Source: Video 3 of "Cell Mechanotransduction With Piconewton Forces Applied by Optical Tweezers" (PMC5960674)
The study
The authors use an oscillating optical trap to press a 3.5 µm polystyrene bead vertically against cultured NG108-15 cells (mouse neuroblastoma × rat glioma hybrid, plated in medium that induces neuronal differentiation) with piconewton forces, while imaging the cell.

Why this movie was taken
It belongs to the test of repetitive low-strength stimulation: 1 s force pulses separated by 4 s rests, at half the standard trap stiffness (k/2). The related figure uses two trains of 6 pulses; whether this movie covers both is not stated. Left panel: brightfield. Right panel: fluorescence of the calcium dye Fluo-4 (brighter when calcium rises), probably shown as change over baseline (DF/F); the panel is unlabelled. The clock runs from -45.6 to 129.6 s, about 0.8 s per frame; zero is presumably stimulation onset, but this is not stated. No scale bar is visible in the frames supplied.

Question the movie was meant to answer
Does the calcium signal change during repeated weak force pulses, and if so, when, where and how often?

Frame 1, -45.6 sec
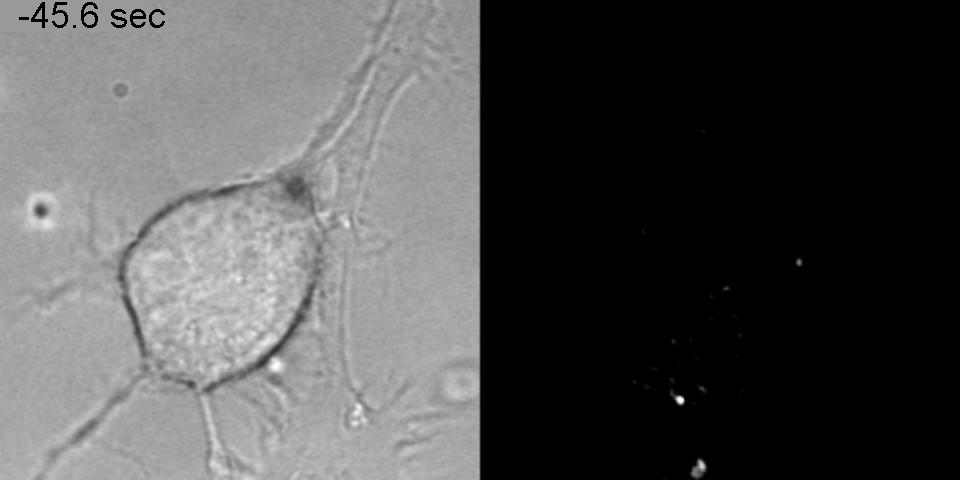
This is one NG108-15 cell, a neuron-like hybrid with a large granular soma that has put out several neurites and finer side processes, as expected in differentiation medium. At rest, such cells hold cytosolic calcium near 100 nM by pumping it out across the membrane and into the endoplasmic reticulum. The steep gradients left behind let a brief channel opening raise calcium quickly. Pressing on the surface tensions the membrane and its actin cortex, which could open mechanosensitive cation channels; calcium entering there might stay local, or be amplified by voltage-gated channels or store release. The experiment asks whether weak, repeated 1 s pushes are enough, and whether responses follow each pulse or build up.

At -45.6 s, presumably before stimulation, the cell is close to rest: Fluo-4 shows no elevation across the soma, only faint specks in its lower half. Small bright spots sit at the base of the lower neurite, on the swelling farther along it, and at the soma's right margin. These may be spontaneous local calcium activity, but in a ratio image thin, dim processes also exaggerate noise or slight movement, so one frame cannot decide. I cannot identify the trapped bead with confidence; the dark spot at the root of the upper neurite is one candidate.

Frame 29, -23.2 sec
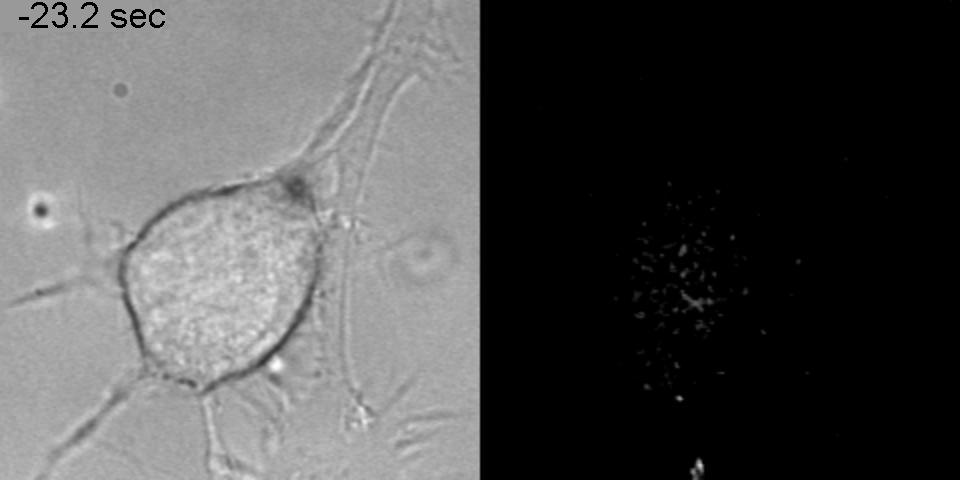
The cell stays near resting calcium through this presumably unstimulated stretch, with no sustained rise filling the soma. The soma's Fluo-4 speckle flares across most of the soma for a single frame at -43.2 s, shrinks to the lower half by -41.6 s, is nearly gone from about -40 to -25 s, and returns at -23.2 s at roughly half the strength of the first flare. It is dim and patchy, with no visible origin or spread, so I read it as small fluctuations around the display threshold, though weak spontaneous store release is possible. Force responses must exceed this flicker.

The spots at the base and swelling of the lower neurite persist for some 20 s, with the basal one dim in the last frame. That is too long for a single brief calcium spark and argues against random noise; sustained local calcium or slight movement relative to baseline remains possible.

Meanwhile the fine process on the soma's left becomes straighter and more distinct, probably through actin-driven remodelling or a shift into focus. An out-of-focus, bead-like sphere moves through the medium toward the level of mid-soma but stays clear of the cell; whether it is the trapped bead is uncertain.

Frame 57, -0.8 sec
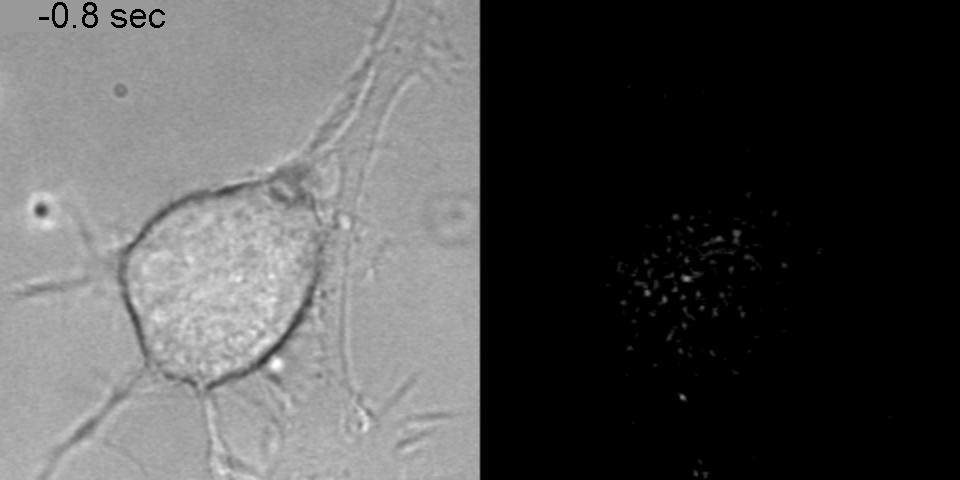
The bead at the root of the upper neurite is now moving along the optical axis, but the cell answers with no clear calcium rise before zero. The dark spot there turns into a faint ring by -12.0 s, a bright-centred sphere at -8.0 and -4.8 s, then a faint ring again at -0.8 s. It stays at the same place on the cell, so it is very probably the trapped bead, and the sphere drifting away through the medium is not. This is probably positioning or test contact; focus alone does not give direction or force.

Fluo-4 in the soma nearly disappears, then returns as a patchy speckle, denser at -0.8 s but similar to that at -23.2 s, so still baseline flicker. A few faint spots lie beside the bead at -8.0 and -4.8 s. They could be slight local calcium entry, but a refocusing bead can also distort the ratio. The lower neurite's swelling fades almost to background, so that elevation was not permanent.

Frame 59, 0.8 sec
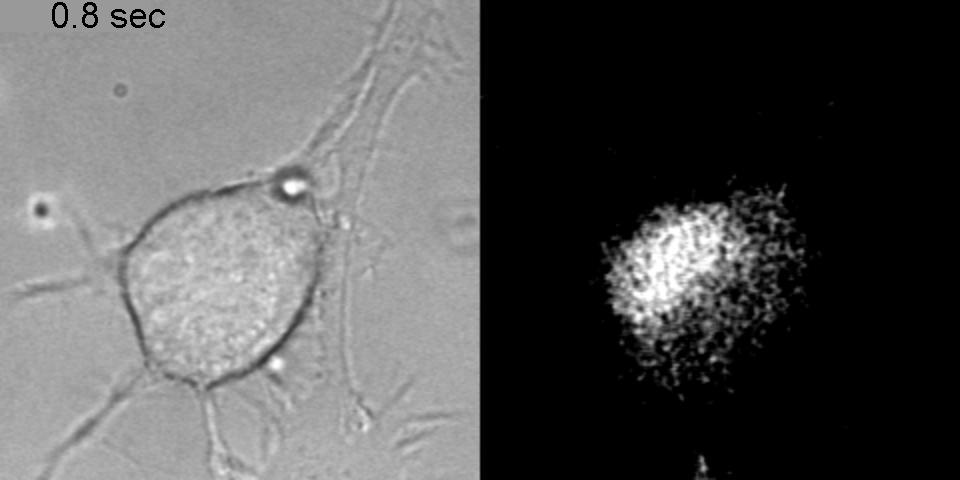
The cell fires a brief, soma-wide calcium transient as the bead snaps to a new axial position, probably the first force pulse. Within one 0.8 s frame, Fluo-4 goes from resting flicker to saturating the upper soma, with weaker signal in the lower half and in the lower neurite, far from the bead. This far exceeds earlier fluctuations, and the soma's outline does not shift, so movement is an unlikely cause. Differentiated NG108-15 cells can fire action potentials (PMC3502467), so such near-simultaneous spread suggests that mechanosensitive current depolarised the cell and opened voltage-gated calcium channels; fast store release could contribute, and the sampling is too slow to show an origin.

By 0.8 s the signal has dropped sharply although the bead remains displaced, suggesting channel closure or inactivation, buffering and pumping. Calcium fades beside the bead but lingers in an oval region of the upper-left soma. That may be the nucleus, but brightfield shows no clear nuclear outline there, and in hippocampal neurons nuclear and cytosolic calcium rise and fall together (PMC1950097), so uneven dye or cell thickness is as likely. One event cannot exclude coincidence or a direct laser effect.

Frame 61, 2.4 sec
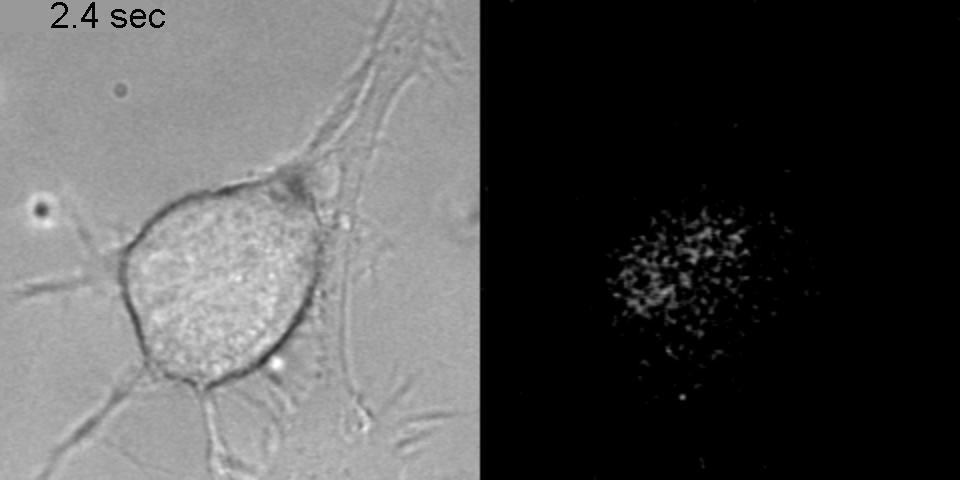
The cell is clearing its calcium load as the first excursion of the bead ends. By 1.6 s the bead has left its displaced position and is again a faint grey patch at the root of the upper neurite. It was displaced for only about two frames, close to the 1 s expected for a pulse, which strengthens that reading. The bead's return evokes no second rise, so this discharge goes with the outward displacement, though focus alone does not show which position presses on the membrane.

Fluo-4 falls steeply by 1.6 s and to patchy speckle by 2.4 s, with the lower neurite fading too. Such quick recovery argues against prolonged channel opening or sustained store release. Probably membrane pumps, uptake into the endoplasmic reticulum and mitochondria, and buffering remove a short influx. The upper-left soma is last to clear and at 2.4 s is still several times brighter there than resting flicker ever was, so this is a true residue of the transient. Slow clearance there, thicker cytoplasm or a nucleus could all explain it, and no nuclear marker decides.

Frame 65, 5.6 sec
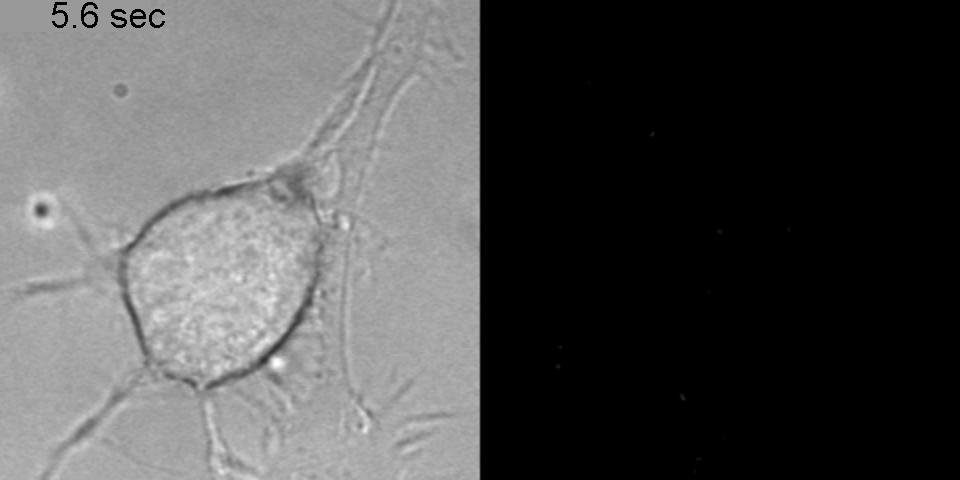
The cell finishes clearing its calcium and does not fire a second soma-wide transient, although the bead makes another axial excursion. Residual Fluo-4 in the upper-left soma thins to scattered specks by 4.0 s and is nearly gone by 4.8 s. The bead shifts from 3.2 s, is a bright-centred sphere at 4.0 and 4.8 s, as it was at 0.0 and 0.8 s, and returns to a faint patch by 5.6 s. The two excursions begin 4.0 s apart on the movie's clock, shorter than the 5 s cycle described, but alike in form, so this is probably the second push.

If so, mechanosensitive or voltage-gated channels may still be inactivated, calcium-activated potassium current may be holding the cell below threshold, or so weak a force may succeed only sometimes. A small Fluo-4 cluster at the bead at 4.8 s, gone at 5.6 s, could be local entry without amplification, but similar spots lay there while the bead was bright-centred before zero, so the refocusing bead could produce it too.

By 5.6 s the soma is quieter than before stimulation, perhaps from stronger calcium extrusion or slight dye bleaching.

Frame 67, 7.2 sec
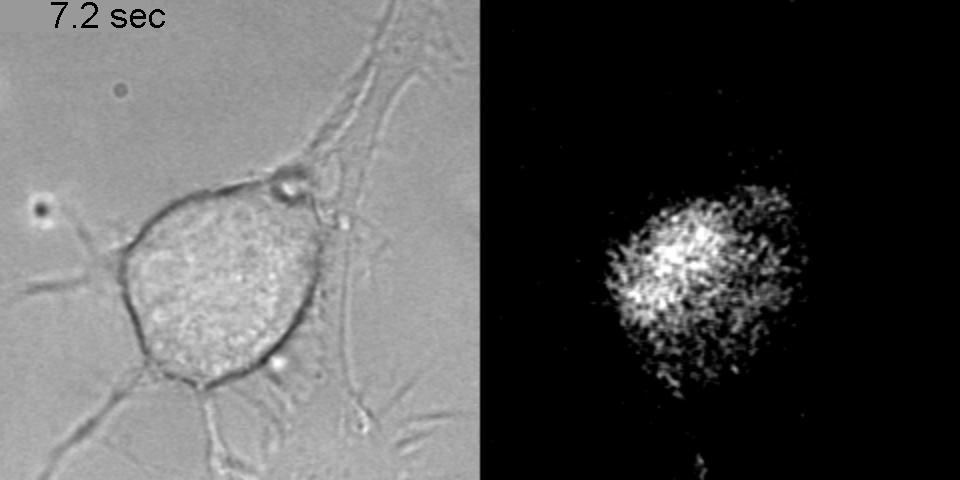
The cell fires a second soma-wide calcium transient, about 6.4 s after the first. Fluo-4 jumps from near darkness at 5.6 s to saturating the upper soma at 6.4 s, with weaker signal in the lower half and, at about half its first strength, in the lower neurite. By 7.2 s it has largely fallen, fastest beside the bead and slowest in the upper-left oval. This repeat of the first pattern suggests the same excitable mechanism, probably voltage-gated entry, has recovered.

Timing is less tidy. The second excursion of the bead began at 4.0 s, 2.4 s before this discharge, and the bead still looks like a faint patch at 6.4 s; it starts its third excursion only at 7.2 s. The discharge could therefore be a late answer to the second excursion, a response to the return movement or to the dark position, or firing that outlasts the first push. A third push that had begun but was not yet in the brightfield exposure is also possible. After some 45 quiet seconds, two events so close favour stimulation over chance.

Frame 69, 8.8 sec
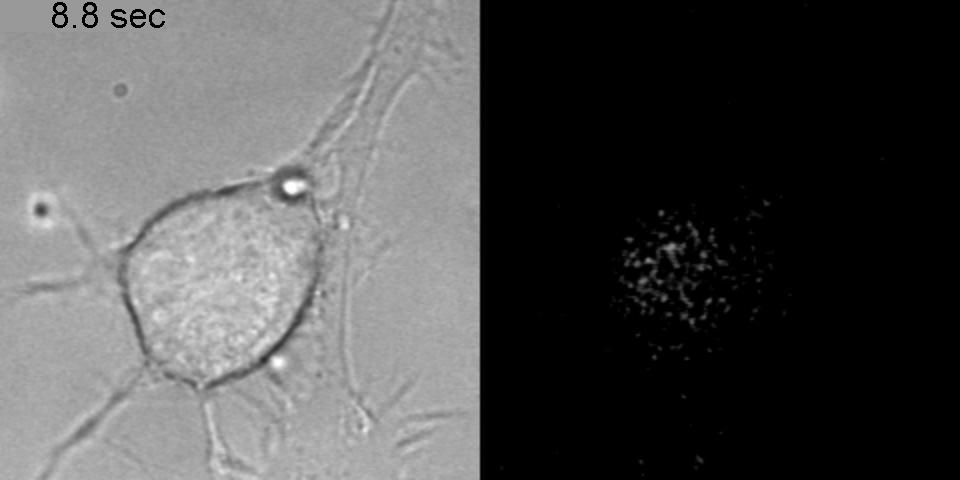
The cell clears its second calcium load about as quickly as the first, so one extra discharge has not visibly slowed recovery. Fluo-4 drops steeply by 8.0 s and to sparse speckle by 8.8 s, about 2.4 s after the peak, with the lower neurite fading too. The upper-left oval again empties last. This pace suggests pumps and buffers are still coping and entry has stopped, with no sign yet of build-up.

The bead is strongly bright-centred at 8.0 and 8.8 s, which is its third excursion, again about 4 s after the one before. It brings no new transient, as at 4.0 s, so the cell is either refractory after its discharge moments earlier or answered this push at its very start. A compact Fluo-4 spot exactly at the bead at 8.0 s is about five times as bright as the one at 4.8 s and gone by 8.8 s. It appears while the soma still holds calcium, so it could be residual or local calcium under the bead, made conspicuous by the bead's own focusing of light.

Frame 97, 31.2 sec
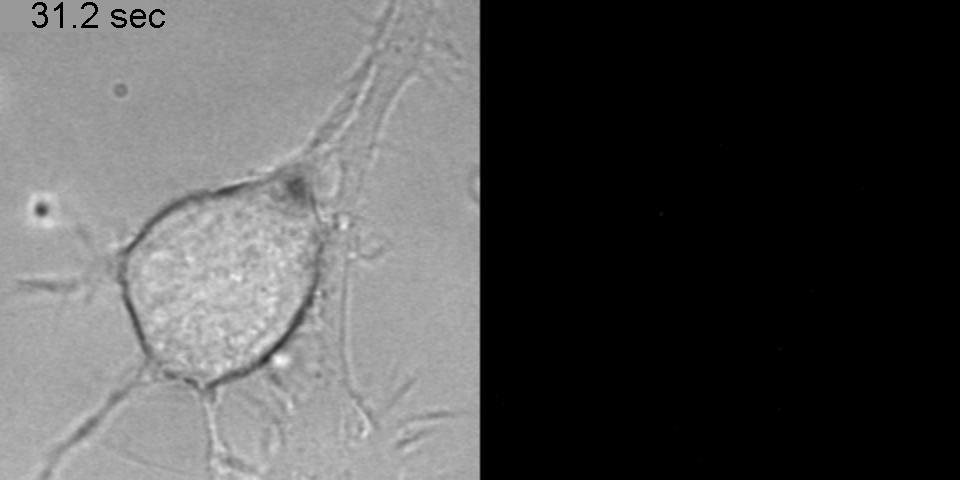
The cell returns to rest and fires no further calcium transient, although the bead keeps cycling. It becomes bright-centred again at 12.0, 16.0 and 20.0 s, each time for about two frames, then stays faint from about 22.4 s. With the excursions at 0.0, 4.0 and about 8.0 s this makes six, matching a six-pulse train, and the last three evoke nothing in the soma beyond scattered specks.

The response therefore adapted after the first two discharges rather than building up. Inactivated mechanosensitive or voltage-gated channels, calcium-activated potassium current, or a cortex that has yielded under the bead could explain this; the frames cannot separate them. The soma becomes darker than before zero, from lower calcium or dye bleaching.

The small Fluo-4 cluster at the bead returns with each bright-centred phase and disappears each time the bead refocuses, without any rise in the soma. Such strict coupling favours an optical artefact over local entry. The long faint phase at the end shows that faint is the bead's position when the trap is not cycling, so the bright-centred excursions are the likelier pushes, though the direction of force is not shown.

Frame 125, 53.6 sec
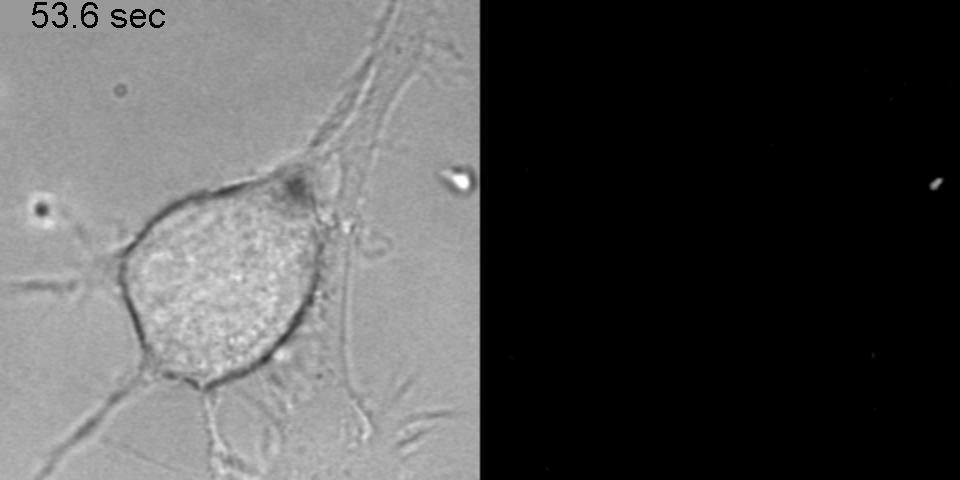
The cell stays at rest, with no delayed calcium discharge and no slow rise in the soma or neurites. Fluo-4 shows only isolated specks that do not persist in any structure. This silence argues against stimulation having started lasting store-driven oscillations or a membrane leak, and the soma keeps its outline without swelling or blebbing. The two discharges remain confined to the first seconds after zero, which strengthens their link to stimulation.

The bead stays a faint dark patch at the root of the upper neurite without a single excursion, so this is probably the pause between trains, giving inactivated channels time to recover. The baseline flicker has not returned, so lower calcium and bleaching both remain possible. If bleaching has lowered the baseline, very small rises would now stay below the display threshold.

The compact Fluo-4 spot at 53.6 s coincides with a particle drifting in the medium and is not a cellular response.

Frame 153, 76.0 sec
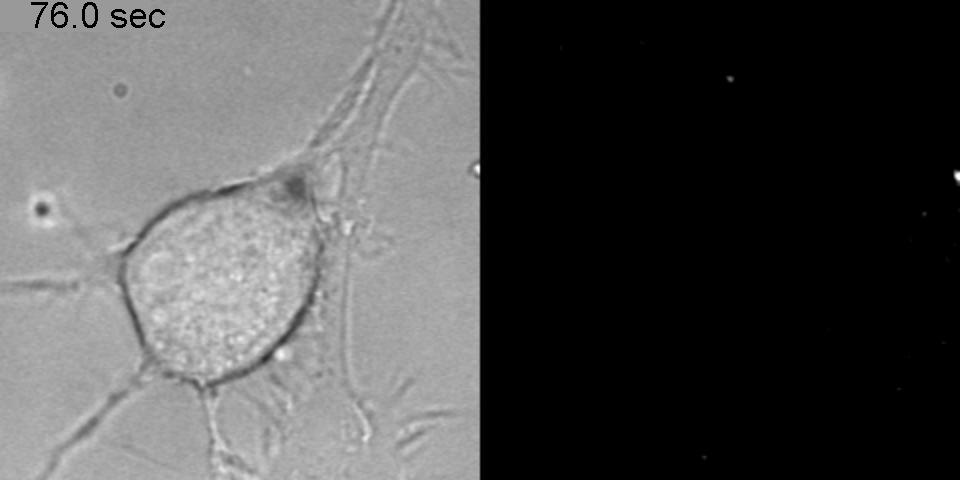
The cell remains near resting calcium, with no soma-wide transient and no slow rise in Fluo-4, so it has now been quiet for more than a minute since the second discharge. The bead keeps its faint, dark appearance at the root of the upper neurite in every frame, without any excursion, so the pause continues. The long silence while the bead stays put suggests that contact alone does not excite the cell, and that the two early discharges were not the start of a spontaneous rhythm.

One small change appears far from the bead. Faint Fluo-4 specks sit among the fine processes beside the distal upper neurite at 60.8 and 64.8 s, then disappear. These processes also shift and change shape, probably through cytoskeletal remodelling, so their movement could distort the ratio; weak local calcium entry is possible but unproven. The brighter spots away from the cell follow drifting particles.

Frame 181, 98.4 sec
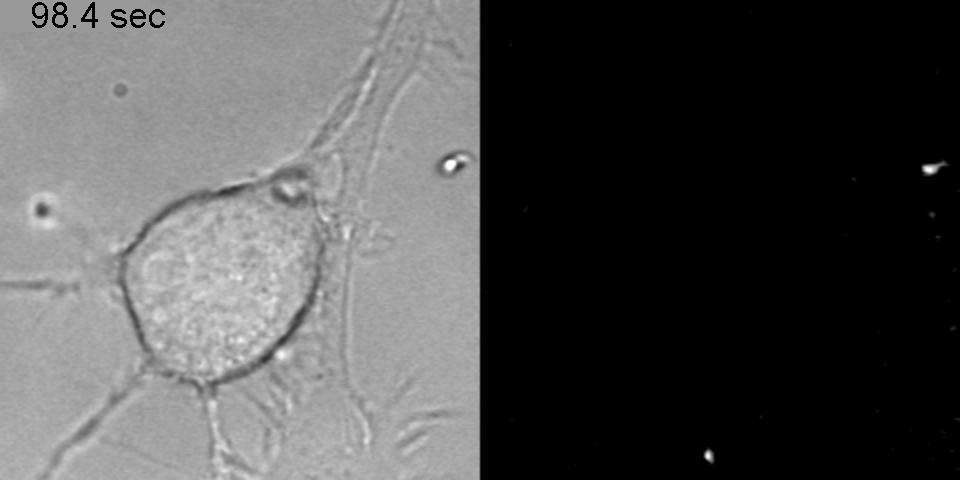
The cell's soma stays near resting calcium as the long pause ends and the bead is moved again, probably in preparation for a second train. The bead keeps its dark, faint look until about 96 s, begins to change at 96.8 s, and is a faint bright-centred ring by 98.4 s. It moves gradually over several frames, unlike the abrupt excursions of the first train, and the soma shows no Fluo-4 rise with it. If this displacement presses the membrane, it has not yet excited the cell.

The process leaving the bottom of the soma behaves differently: a compact Fluo-4 spot there recurs from about 83 s, grows stronger over the next 15 s and is clearly brighter at 98.4 s. It appeared before the bead moved, so its onset is not a force response. Sustained local calcium in a small swelling is possible. However, the spot lies slightly to one side of the swelling that was bright before zero, and this process has slowly changed shape since the start, so movement relative to its baseline could produce the same signal.

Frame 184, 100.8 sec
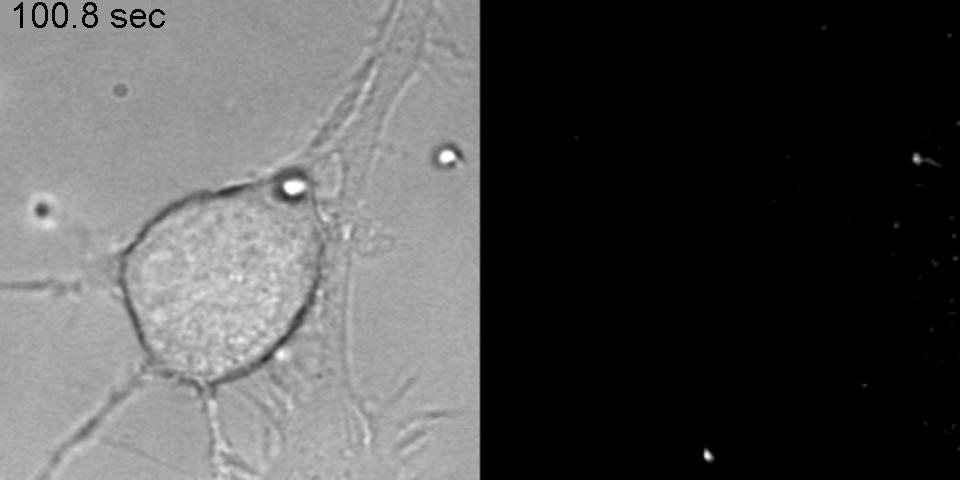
The cell stays at resting calcium while the bead is moved further along the optical axis. The bead at the root of the upper neurite remains a ring at 99.2 s, then is strongly bright-centred at 100.0 and 100.8 s, yet the soma and lower neurite show no Fluo-4 rise. Frames now come every 0.8 s, so a discharge like the first two could not have slipped by. Channels may still be inactivated or the cortex softened, but a similar bead shift before zero also evoked nothing, so this is more likely positioning before a second train than a failed push.

The bright-centred bead now has no Fluo-4 cluster beside it, only specks within the flicker. That weakens my earlier claim that refocusing alone produced that cluster, although bleaching or a different bead height could hide it.

The spot on the process below the soma persists, varying slightly and independently of the bead, so it is still not a force response.

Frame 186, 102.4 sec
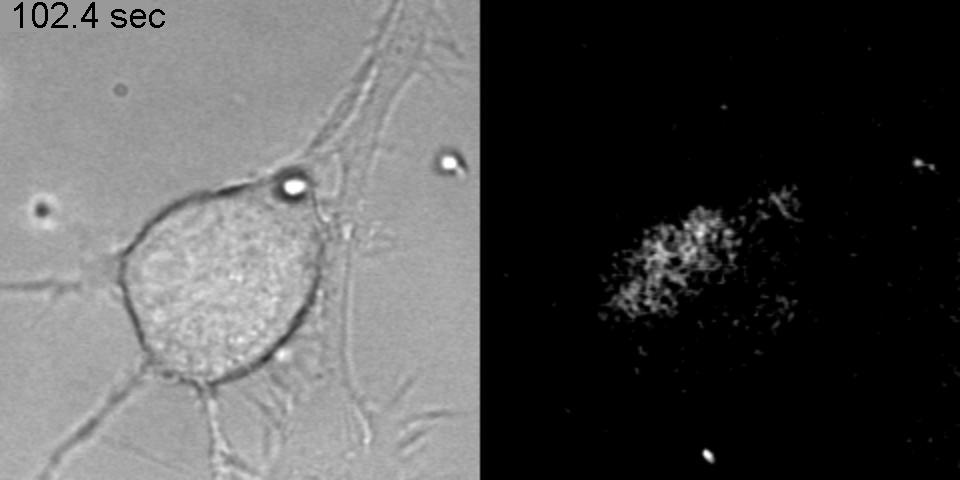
The cell fires a third calcium transient in the soma, about 95 s after the second, so its excitable mechanism survived the long quiet. Fluo-4 rises from near darkness at 100.8 s to fill the upper soma and the root of the upper neurite at 101.6 s, with only sparse signal in the lower half. This recovery after rest fits reversible adaptation, such as channels leaving inactivation, better than lasting damage.

The response looks weaker than the first two: in the upper-left soma it reaches less than half their displayed brightness and hardly saturates, and the lower neurite shows no clear rise beyond its persistent spot. Smaller entry, bleaching, or sampling after the peak could explain that.

By 102.4 s calcium is already falling, again slowest in the upper-left oval. A faint remnant at the bead may be local calcium or optical distortion.

The bead is held bright-centred throughout and makes no excursion at this moment, so the discharge comes 1 to 2 s into a steady hold and before any cycling has resumed. A similar hold before zero evoked nothing. The discharge may be a delayed answer to the slow displacement or to sustained pressure, or a spontaneous event; it cannot be counted as a response to one of the pulses.

